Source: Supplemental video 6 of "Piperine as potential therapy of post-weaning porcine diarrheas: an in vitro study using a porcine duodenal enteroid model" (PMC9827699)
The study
The authors grow enteroids from duodenal crypts of weaned piglets and use them to test how piperine, a black pepper alkaloid, affects processes linked to post-weaning diarrhea, including fluid secretion.

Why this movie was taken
It is one condition of a 3D enteroid assay in which the area of each enteroid is used as a readout of fluid secretion. Enteroids embedded in Matrigel in a 48-well plate were pretreated for 1 h with 200 µM DIDS, a non-specific chloride channel blocker, then given 5 µM forskolin, an adenylate cyclase activator used as a secretory stimulus. Other movies show vehicle, forskolin alone, or forskolin with other compounds. Single panel, greyscale transmitted-light view of many enteroids, no fluorescent marker described. Images were taken every 5 min; the printed clock (h:mm:ss) runs from 0:00:00 to 3:00:00. It is not stated whether clock zero is exactly the moment of forskolin addition. Scale bar 1000 µm.

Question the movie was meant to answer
Over 3 h with forskolin and DIDS, does the size or appearance of the enteroids change, and if so how, when and in which ones?

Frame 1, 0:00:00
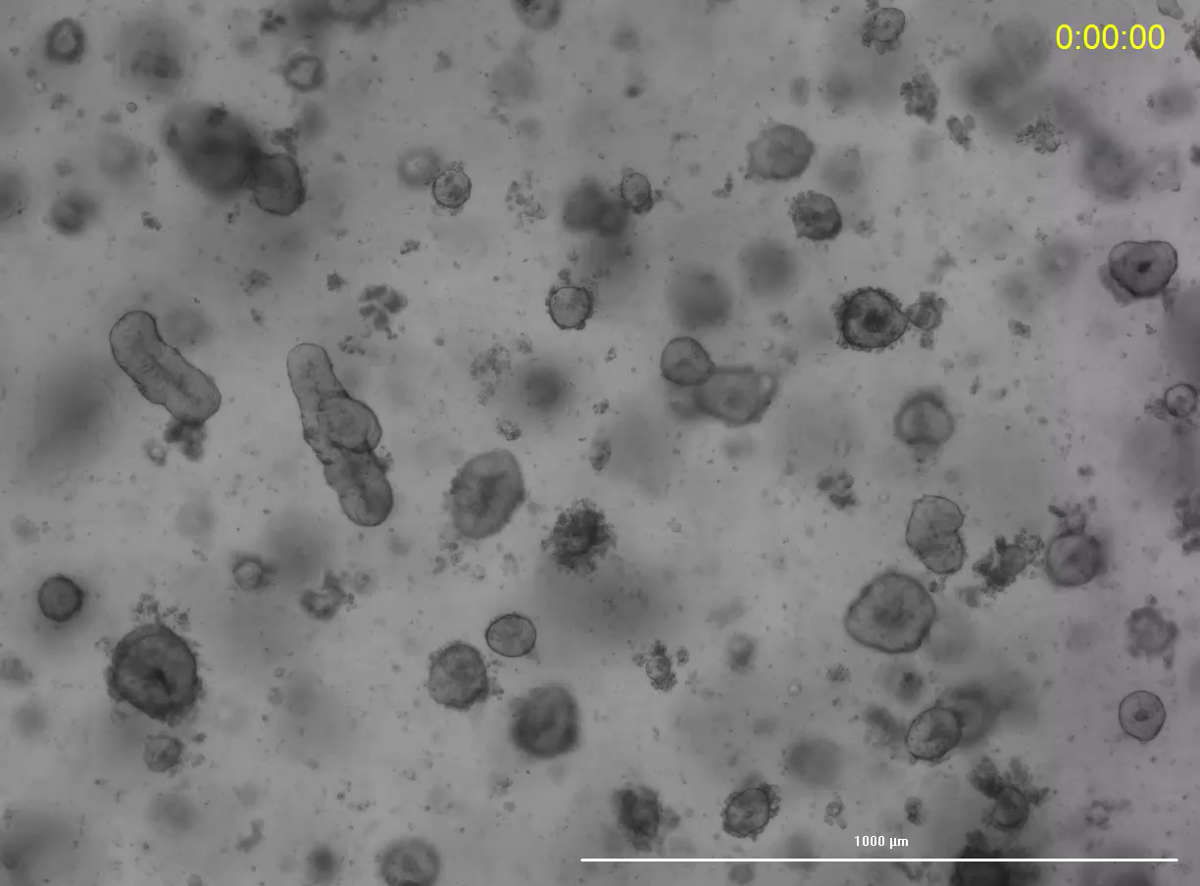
Each enteroid is a closed sac of duodenal epithelium grown from piglet crypt stem cells, normally with the apical membrane facing the lumen and the basal side against the Matrigel. In intestinal epithelium, forskolin raises cAMP, and PKA then opens apical CFTR. Chloride loaded basolaterally by NKCC1 leaves into the lumen, and sodium and water follow. Because a sealed sac cannot drain, secretion inflates it, so its area reports net fluid movement. DIDS tests how much of this depends on DIDS-sensitive anion transport. It blocks several chloride channels and bicarbonate transporters, but CFTR conductance has generally been classed as DIDS-insensitive (PMC5449500). Added to the medium, it also meets the basolateral membrane first, so substantial swelling could persist.

At clock zero the enteroids look largely uninflated. The two elongated ones, roughly 230 and 330 µm long, have thick walls, and the left one has only a narrow, slit-like lumen along its axis. Many rounder ones, about 70–150 µm across, are dense, some with a small dark centre that is probably a lumen holding shed cells. Clumps around and between them are probably dead cells or failed crypt fragments. Enteroids lie at several depths, so only those in focus have outlines reliable enough to compare. A single frame cannot show whether secretion has begun.

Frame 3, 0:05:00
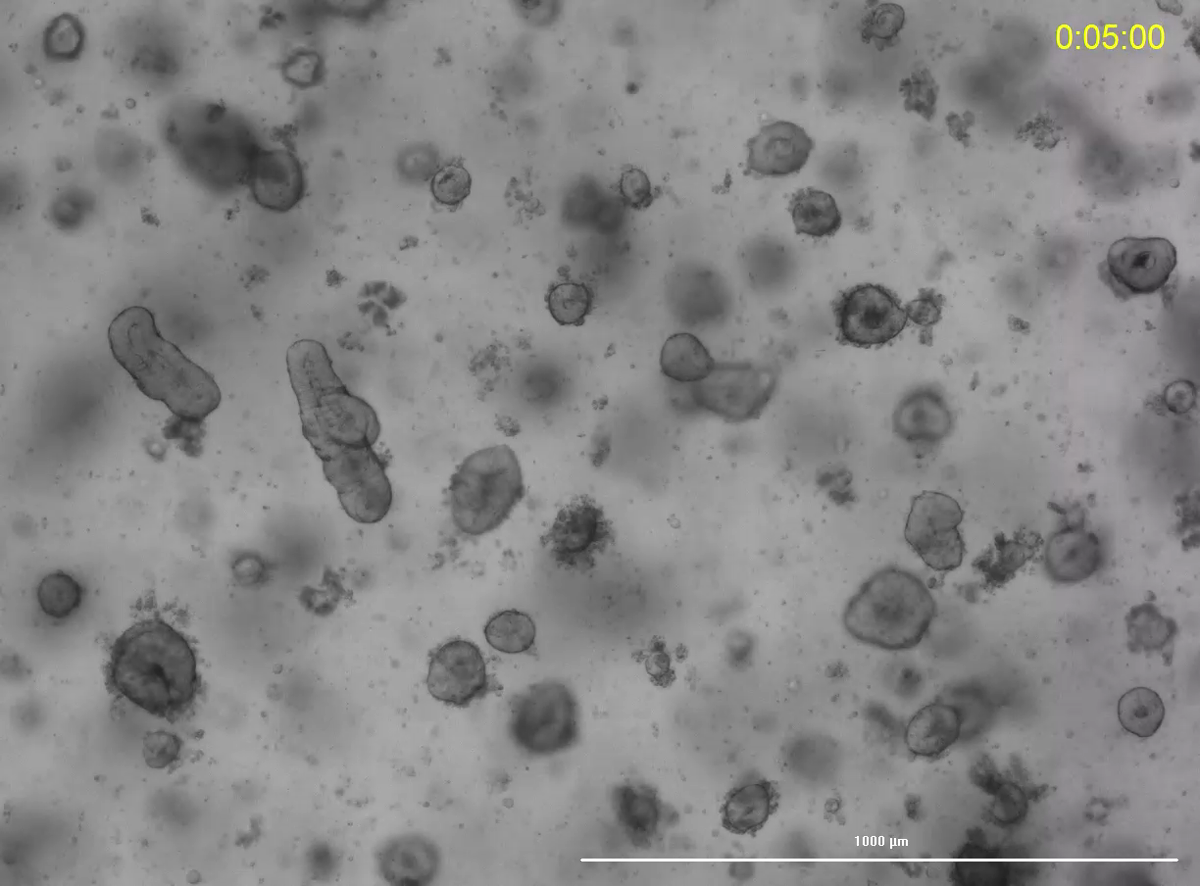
The enteroids show no clear net fluid gain in these first 5 minutes. The two elongated enteroids keep their length, width and thick walls, and the rounder ones in focus keep essentially the same outlines and dark centres. The axial slit of the left elongated enteroid is less distinct, but the focus shifted slightly across the whole field, so this cannot be taken as the lumen opening.

This does not yet show that DIDS is blocking secretion. In other epithelia, forskolin raises cAMP and activates CFTR within minutes, but fluid has to accumulate before area changes. Early fluid would probably widen a collapsed lumen before pushing the outer wall outward, and projected area grows less steeply than volume. Ion transport could therefore already be under way unseen, or forskolin may have only just reached the cells through the Matrigel. For now, this frame works as a second baseline.

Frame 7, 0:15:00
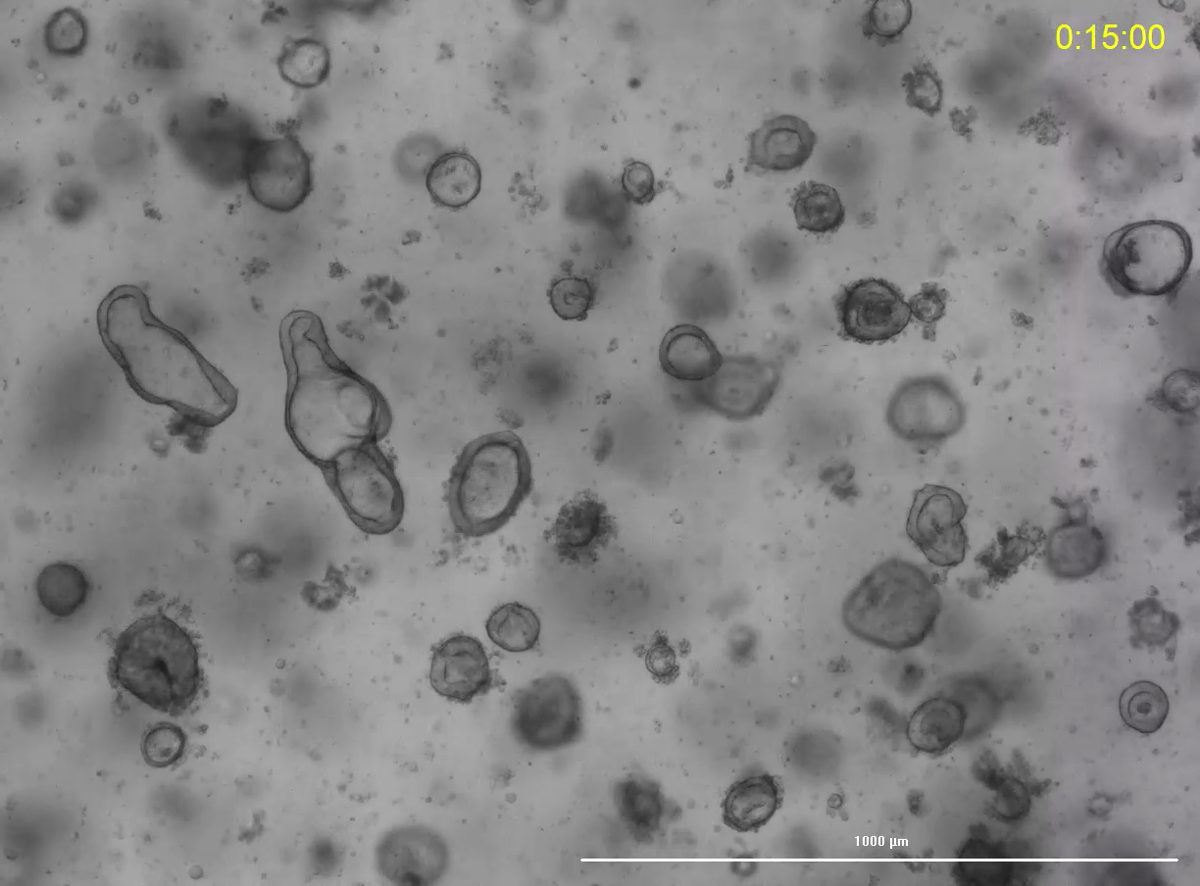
Fluid secretion is now inflating many enteroids despite DIDS. By 0:10 the two elongated enteroids and the oval one beside them have open, clear lumens bordered by a distinct epithelial wall. The elongated outlines have already grown by about a quarter or more, the oval one by only about a tenth. By 0:15 the walls are thinner and the outlines wider, most obviously in the middle of the right elongated enteroid, where a narrow waist still marks off its lower compartment. In the oval enteroid the order is clearest: fluid fills a collapsed lumen before stretching the epithelium, and inward accumulation fits an apical-in polarity.

Forskolin is the likely trigger: in the study's vehicle movie outlines stay constant, while with forskolin alone lumens also open by 0:10. The DIDS-insensitive route is therefore enough to start swelling without visible delay. CFTR is the expected chloride exit, but enteroids in the study's CFTRinh-172 movie inflate on much the same schedule, so the channel is not settled.

The response is uneven: the enteroid near the upper right edge widens from roughly 110 to 150 µm, its dark luminal material pushed aside, while several dense, debris-collared ones barely change. These may be leaky, less viable or poor in CFTR.

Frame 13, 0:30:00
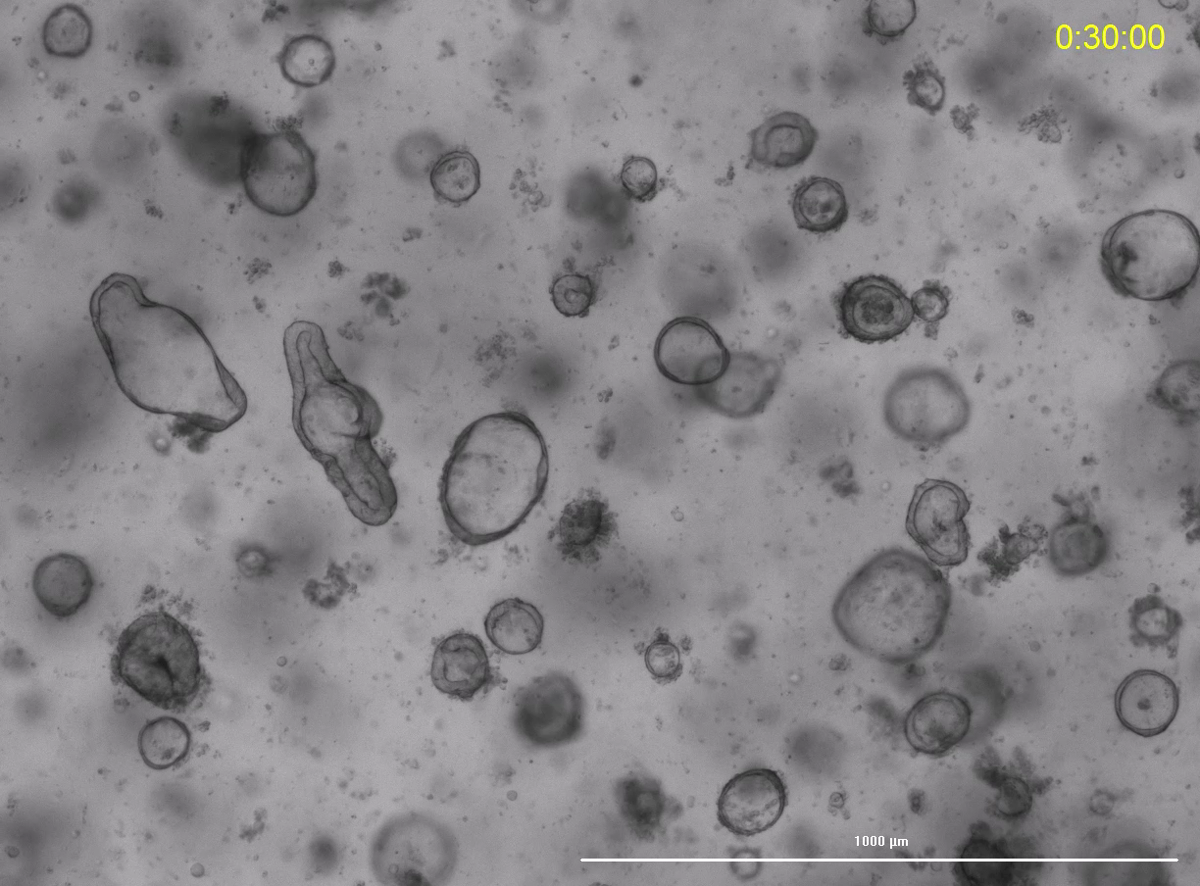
Fluid secretion keeps inflating most responsive enteroids, but a few now lose fluid, and one probably loses its seal. The oval enteroid grows from about 130 × 185 to 170 × 235 µm as its wall thins, and the large round one at lower right gains about half its area again. The left elongated one balloons mainly in its middle while its ends stay thick, perhaps because these are stiffer, crypt-like buds.

The right elongated enteroid widens until 0:20. Its lower compartment then shrinks by 0:25, followed by the central one by 0:30, and its walls thicken again. Such fast, stepwise deflation fits luminal fluid escaping through a breach or opened junctions, with the stretched epithelium recoiling. A small debris-fringed enteroid at the upper left also contracts between 0:25 and 0:30. No hole is visible, so the leak is inferred; absorption seems too slow. The lost area therefore should not be read as DIDS blocking chloride secretion.

Some slower enteroids now respond, including a debris-collared one near the lower edge, so a collar does not reliably mark a non-responder. The large dense one at lower left still barely changes.

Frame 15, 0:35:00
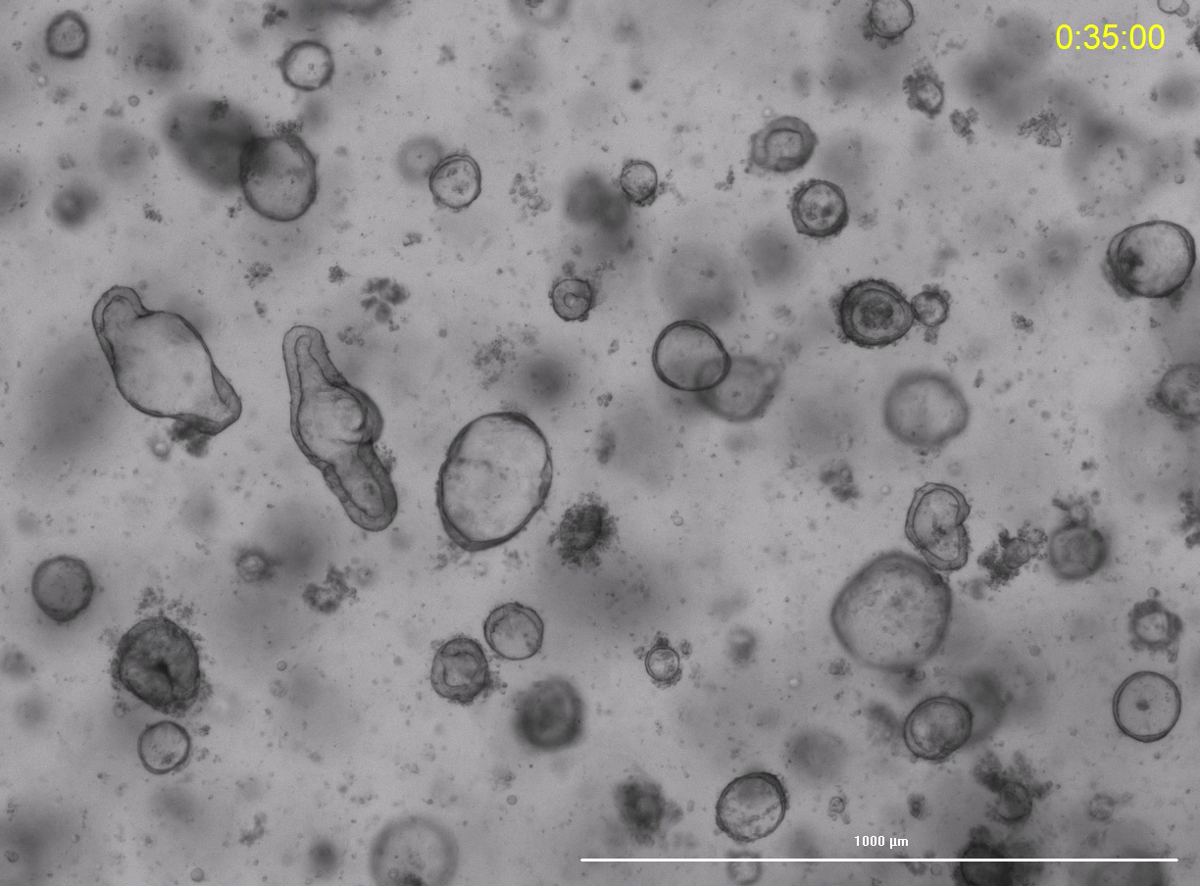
Fluid secretion continues under DIDS, but individual enteroids now gain and lose fluid independently. The oval enteroid still expands, to about 190 × 230 µm, and several round ones enlarge slightly, so the secretory drive persists.

Three others shrink within these 5 minutes. The enteroid near the upper right edge falls from about 165 × 150 to 150 × 135 µm, a small one at the upper left also contracts, and both walls thicken. The left elongated enteroid shortens, and its neck indents beside the upper bud. Partial leakage followed by elastic recoil of the epithelium is the likeliest cause. A wall contraction could contribute, but no breach is visible.

The right elongated enteroid appears to be refilling: its central lumen is clearer and slightly wider. If it did leak, the opening has probably closed enough for secretion to outpace loss, which suggests a transient breach rather than epithelial death. Area therefore tracks secretion minus leakage, and shrinkage alone is not evidence of DIDS inhibition. The large dense enteroid remains essentially unchanged.

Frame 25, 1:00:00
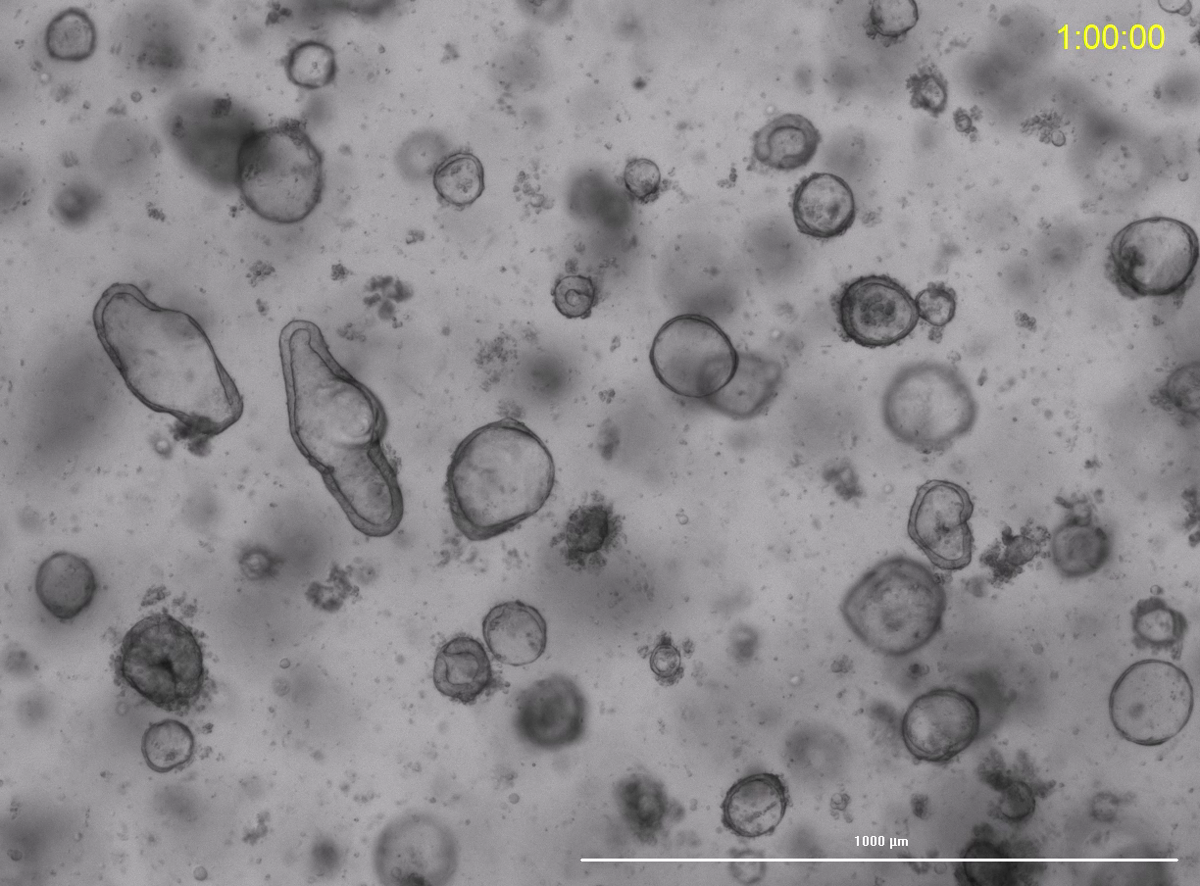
Forskolin-driven secretion still runs at one hour under DIDS, and the enteroids now show fill-and-leak cycles. The left elongated enteroid collapses between 0:35 and 0:40, its body narrowing by more than a quarter and its wall thickening. It then refills over the next 20 minutes, regaining nearly its earlier area by 1:00. Fast loss followed by slower recovery strengthens the case for a transient leak, probably through a breach or opened junctions that reseal. On refilling, the neck beside its upper bud opens out. The right elongated enteroid also keeps refilling, its lower lumen clearing.

Others deflate at different times: the large round enteroid at lower right drops from about 200 to 160 µm between 0:40 and 0:45, and the debris-collared one near the lower edge loses over a third of its area between 0:45 and 0:50. The oval one expands until about 0:45, then shrinks in steps to about 170 × 210 µm. The one near the upper right edge refills by 0:55, then deflates again by 1:00. Meanwhile, a thin-walled one near the lower right edge swells steadily from about 120 to 145 µm. This asynchrony points to local sealing failures rather than late DIDS block; the study's forskolin-alone movie shows the same kind of cycling. The large dense enteroid still barely responds.

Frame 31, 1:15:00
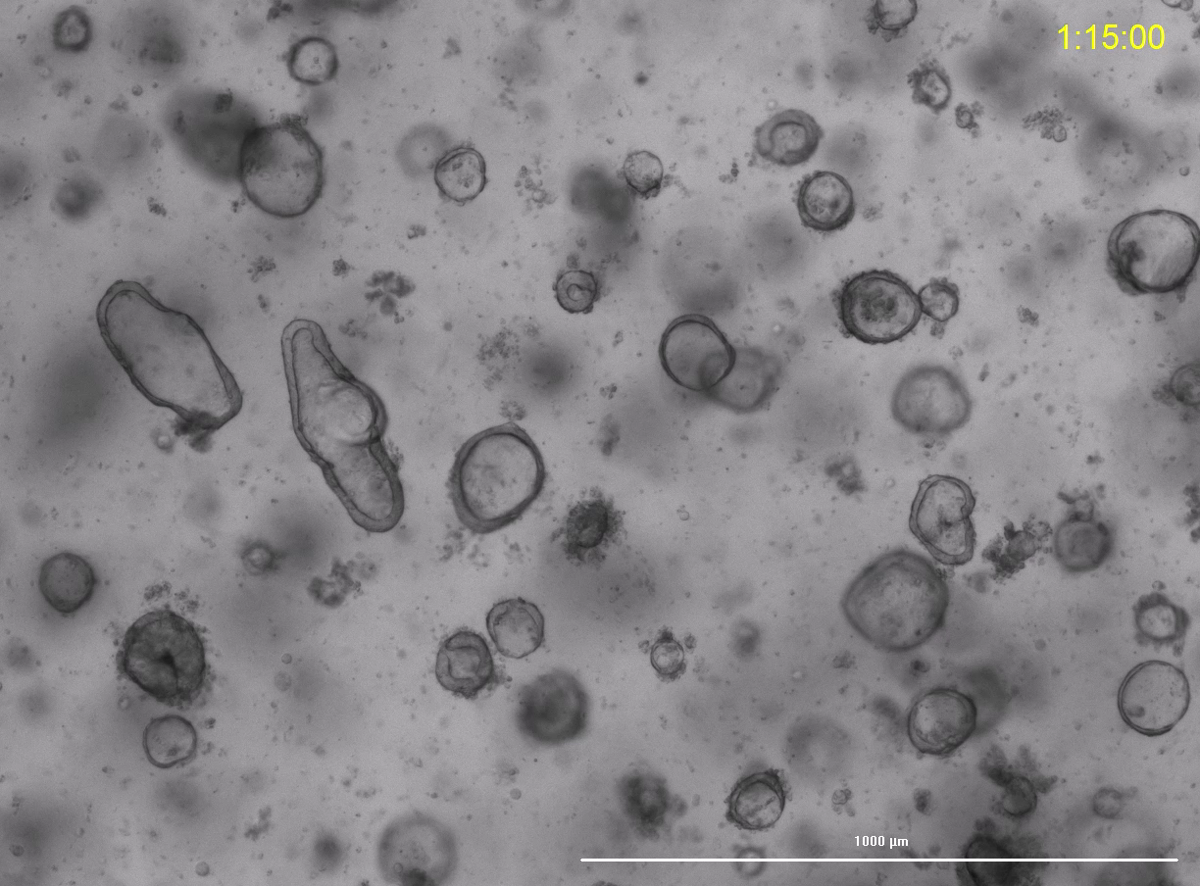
The epithelium still secretes under DIDS, but over this interval more of the clearly focused enteroids lose fluid than gain it. The left elongated enteroid repeats its cycle: its body narrows and its wall thickens by 1:05, then it refills to nearly its earlier width by 1:15. This second rapid collapse and recovery supports a breach or junctional opening that reseals, perhaps at a recurring weak point or pressure threshold.

Others fall at different times. The oval enteroid drops to about 150 × 190 µm, mostly by 1:10, and its wall thickens. The central round one overlapping a blurred neighbour shrinks from about 145 to 125 µm between 1:05 and 1:10, and the formerly steady thin-walled enteroid near the lower right edge falls from about 145 to 120 µm. Between 1:10 and 1:15 three more deflate, each losing about a fifth to a third of its area. The debris-collared one near the lower edge is among them, collapsing for the second time from much the same size. The large round enteroid at lower right and the one near the upper right edge dip at 1:05 but refill to a net gain, so secretion has not stopped. Leakage remains likelier than synchronized DIDS block, though weakening secretion could slow refilling. The large dense enteroid stays essentially unchanged.

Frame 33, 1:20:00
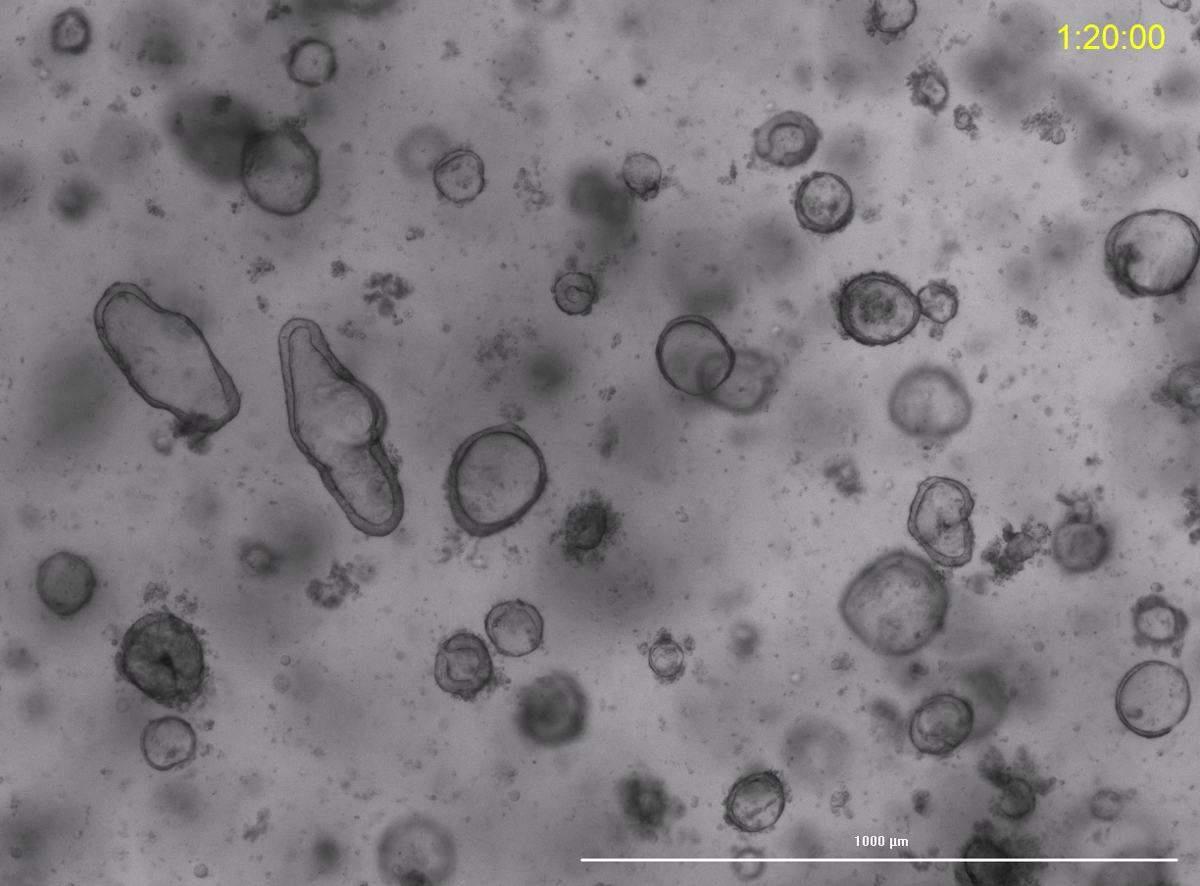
Secretion is again outpacing leakage in several enteroids that had just lost fluid, so the drive to secrete persists at 80 minutes under DIDS. The oval enteroid recovers from about 150 × 190 to 160 × 195 µm, and the central round one overlapping a blurred neighbour widens slightly. The right elongated enteroid's central lumen also broadens a little while its wall stays continuous. Renewed filling after a sudden loss strengthens the reseal-and-refill explanation and weakens that of a delayed DIDS block; these cells probably still export chloride, possibly through CFTR.

The large round enteroid at lower right also enlarges slightly, whereas the left elongated one roughly holds its size, suggesting that inflow and loss are near balance there. Two others lose fluid. In the upper left, the enteroid overlapping a blurred neighbour contracts by about an eighth of its area and its wall looks thicker, consistent with a small leak and elastic recoil. The round one just below the large round enteroid deflates further, so its leak has not yet closed. The gains are modest, so they do not show whether secretion is weaker than earlier. The large dense enteroid remains unresponsive.

